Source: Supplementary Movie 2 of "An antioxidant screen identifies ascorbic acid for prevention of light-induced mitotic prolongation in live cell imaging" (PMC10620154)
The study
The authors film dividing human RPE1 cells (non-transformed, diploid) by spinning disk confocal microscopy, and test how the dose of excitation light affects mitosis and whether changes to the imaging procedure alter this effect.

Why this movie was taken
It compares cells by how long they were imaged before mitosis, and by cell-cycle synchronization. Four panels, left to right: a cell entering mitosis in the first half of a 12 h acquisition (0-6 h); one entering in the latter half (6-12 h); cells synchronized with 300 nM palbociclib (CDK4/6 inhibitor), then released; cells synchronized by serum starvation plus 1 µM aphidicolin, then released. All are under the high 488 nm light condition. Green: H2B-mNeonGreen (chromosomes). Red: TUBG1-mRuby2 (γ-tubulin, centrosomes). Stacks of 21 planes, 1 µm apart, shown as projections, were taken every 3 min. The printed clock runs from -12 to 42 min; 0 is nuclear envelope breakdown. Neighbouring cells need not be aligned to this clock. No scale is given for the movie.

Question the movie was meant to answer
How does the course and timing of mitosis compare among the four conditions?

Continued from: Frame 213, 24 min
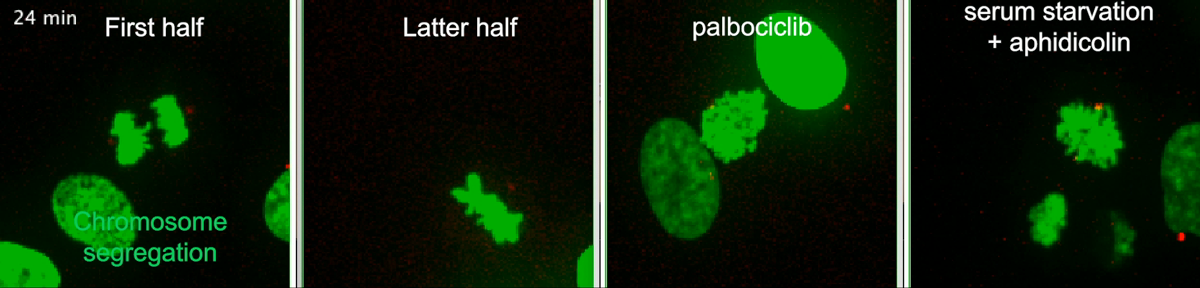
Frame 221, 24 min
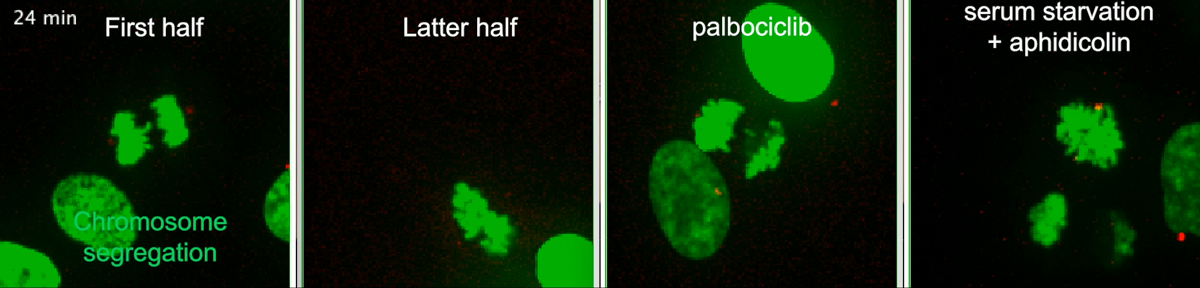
The palbociclib cell has entered anaphase, so its checkpoint has been silenced and separase has released its sister chromatids. Its rounded H2B mass has split into two separate masses, with a weak γ-tubulin pole on the outer side of the brighter one. Such prompt separation suggests that the rounded mass was largely a tilted metaphase plate rather than badly scattered chromosomes.

The dimmer sister mass is ragged, with faint H2B pieces near its inner side and one end. These could be lagging chromosomes or trailing arms, but a tilted spindle that places part of this set at the edge of the imaged depth would also explain the unequal brightness.

The latter-half cell has drawn in its forked arms, yet its chromatin is broader and indented, without a clear gap; anaphase is not established.

These two panels have probably advanced to 27 min ahead of the clock, putting palbociclib anaphase only about one interval after the first-half cell's. The other two panels are held.

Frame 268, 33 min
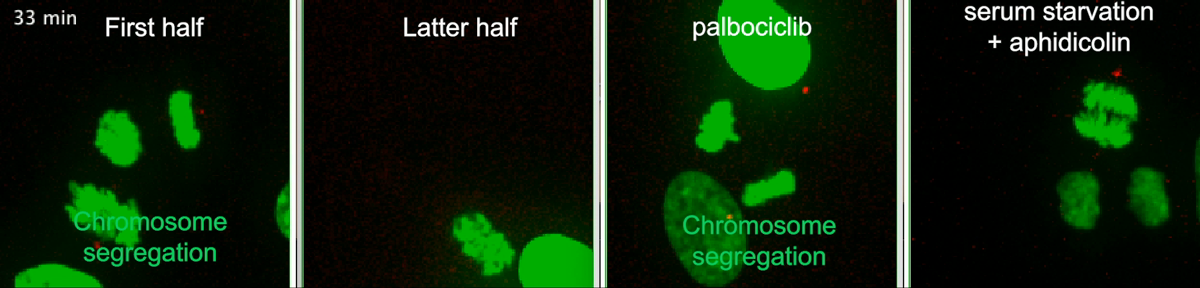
The starvation/aphidicolin cell has now satisfied or silenced its checkpoint and entered anaphase about 33 min after breakdown. Its rounded chromosomes first tightened into a plate, with γ-tubulin poles standing clear on opposite sides, then split into two masses still linked by trailing arms. Gathering of outlying chromosomes and spindle reorientation probably both contributed to that tightening.

The first-half sister masses have moved well apart and drawn in their arms, so the earlier near-spanning arm was probably not a lasting bridge. The palbociclib cell's dim, ragged set has become a compact bar; one faint piece briefly lay apart but no longer does, making lagging at the edge of the imaged depth or a trailing arm likely.

Only the latter-half cell remains unsegregated, its band thick and jagged, so its checkpoint is probably still active. This fits a delay after longer light exposure, though it is one cell.

Beside the first-half cell, a neighbour's nucleus has lost its smooth outline, probably at envelope breakdown; the starvation/aphidicolin neighbour's daughters are smoother and larger, consistent with decondensation.

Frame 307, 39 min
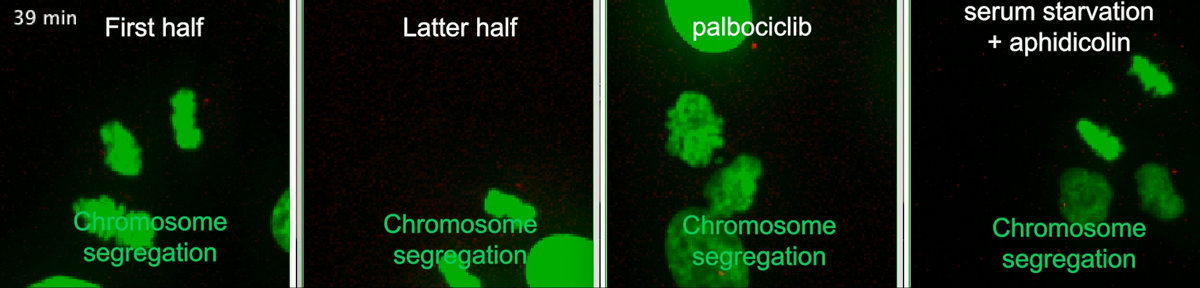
The latter-half cell has now silenced its checkpoint and entered anaphase, at about 36 min and last of the four. Its H2B band split into two sets that were already well apart when first seen, with a γ-tubulin pole outside one of them. Against about 24 min in the first-half cell, this fits slower attachment or checkpoint silencing after longer light exposure, though it is one cell per condition. The starvation/aphidicolin sisters had only just parted at 33 min, so these two cells may have begun anaphase only minutes apart.

The starvation/aphidicolin sisters have drawn in their trailing arms, become compact bars and separated widely while turning together, so no lasting bridge is evident.

The palbociclib daughters have swollen, almost doubling their combined projected area since 33 min, and become mottled with internal gaps, probably decondensing in telophase, though a more face-on view would also enlarge them. A small H2B body lies between them. It resembles the piece that lay apart at 30 min, but none was detectable at 33 or 36 min, so it may have passed out of depth or behind a daughter, or be a different piece. It is probably a lagging chromosome or fragment that could form a micronucleus. The first-half daughters stay compact, and their neighbour remains unsegregated.

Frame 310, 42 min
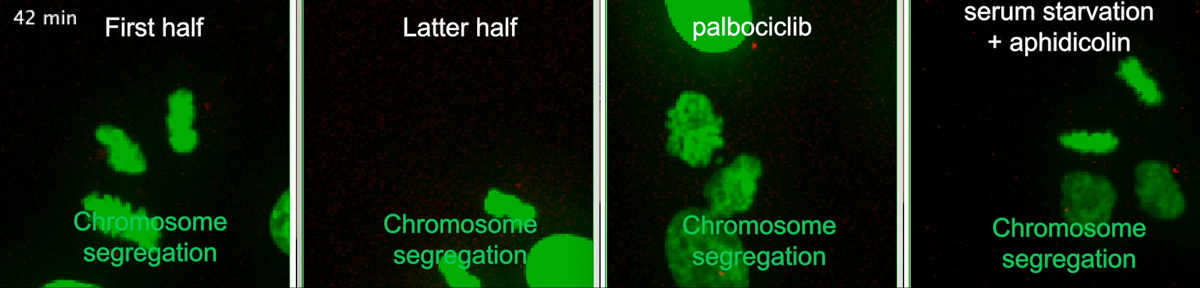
The starvation/aphidicolin sisters have finished most of their separation and are now turning independently, as late anaphase gives way to telophase. One H2B bar has swung roughly 40°, while the other has tilted slightly the opposite way, so the formerly near-parallel pair now forms a V with no further gain in distance. Spindle elongation has probably ended, with furrow ingression or daughter re-spreading bending the pair, though neither microtubules nor the cell cortex is visible. Both sets remain compact.

The first-half daughters are also less parallel and no farther apart, without obvious decondensation. Their neighbour has gathered its chromosomes into a slimmer band with comb-like projecting arms, consistent with congression toward metaphase.

The latter-half and palbociclib panels are unchanged and probably held, so the H2B body in the latter is no new evidence for a micronucleus.

All four followed cells segregated their chromosomes, with sisters first visibly apart at about 24 min in the first-half cell, 27 in palbociclib, 33 in starvation/aphidicolin and 36 in the latter-half cell. The printed segregation labels, which wait for fully parted sisters in the two synchronized cells, read 24, 30, 36 and 36. That fits slower mitosis after longer exposure, but single cells sampled every 3 min cannot establish it.

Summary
CDK1 activity condenses the chromosomes and dismantles the nuclear envelope. Microtubules from opposed centrosomes then capture kinetochores, and the checkpoint restrains separase until attachment is complete. From −12 to −3 min, H2B coarsened inside nuclear outlines, all four cells showed separated γ-tubulin pairs, and the first-half nucleus was notched beside one centrosome. At 0 min all four outlines gave way to ragged chromosome masses. By about 6 to 12 min, the first-half, latter-half and palbociclib cells had chromosomes gathered between two poles, while the starvation/aphidicolin cell kept a gapped ring or lobes, with outlying pieces at 12 min. Sisters were first apart at about 24 min in the first-half cell, 27 in palbociclib, 33 in starvation/aphidicolin and 36 in the latter-half cell; the printed labels read 24, 30, 36 and 36. By 42 min the palbociclib daughters had become mottled, probably decondensing, while the other three pairs remained compact. Microtubules, kinetochores and checkpoint proteins were unlabelled, so their roles are inferred from other work.

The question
The movie answers this partly. All four cells passed through the same stages and segregated their chromosomes, but the latter-half cell took about 12 min longer than the first-half cell. Palbociclib was close to the first-half cell, and starvation/aphidicolin was nearly as late as the latter-half cell. The 24 min frame shows this best: only the first-half cell has separated, and by 42 min all have. That fits a delay after longer light exposure, with palbociclib synchronization largely avoiding it and starvation/aphidicolin not. Low-light and control cells in the study's companion movies had segregated by 18 min and high-light ones by 24 to 27, so even the first-half cell may be slowed. However, there is one followed cell per condition, sampling is every 3 min, and no low-light cell is in this movie. The ranking cannot establish an effect or its cause.

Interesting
The latter-half cell had separated its centrosomes before breakdown and formed a bipolar, band-like chromosome array by 9 to 12 min, yet entered anaphase at about 36. Its band was by then as narrow as the first-half cell's just before anaphase. Its delay may lie in final attachments or checkpoint silencing, not spindle assembly. Confidence is low to moderate; label Mad1 or Mad2 at kinetochores, and test whether an MPS1 inhibitor removes the delay.

A small H2B body lay between the palbociclib daughters at 30 min and again at 39 and 42, but was undetectable at 33 and 36. It is probably a lagging chromosome or fragment, perhaps from replication stress, which other work reports in RPE1 after prolonged CDK4/6 arrest, with chromosome missegregation (PMC8922273). Confidence is moderate that it is real, low that it is one object and low on cause. Follow it for a micronucleus, stain for centromeres and γH2AX, and compare arrested cells imaged with little light.

The palbociclib daughters nearly doubled in projected area by 42 min, about 15 min after separating, while the first-half daughters stayed compact 18 min after theirs. The starvation/aphidicolin cell's neighbour dimmed and enlarged its daughters within about 15 min, and companion low-light or control daughters decondensed within about 12 min, so the first-half cell may be the slow one. Light may slow mitotic exit separately from anaphase timing, though viewing angle and saturated H2B signal could mislead. Confidence is low; measure H2B volume in three dimensions and envelope reassembly with a lamin or nuclear pore reporter across many cells.

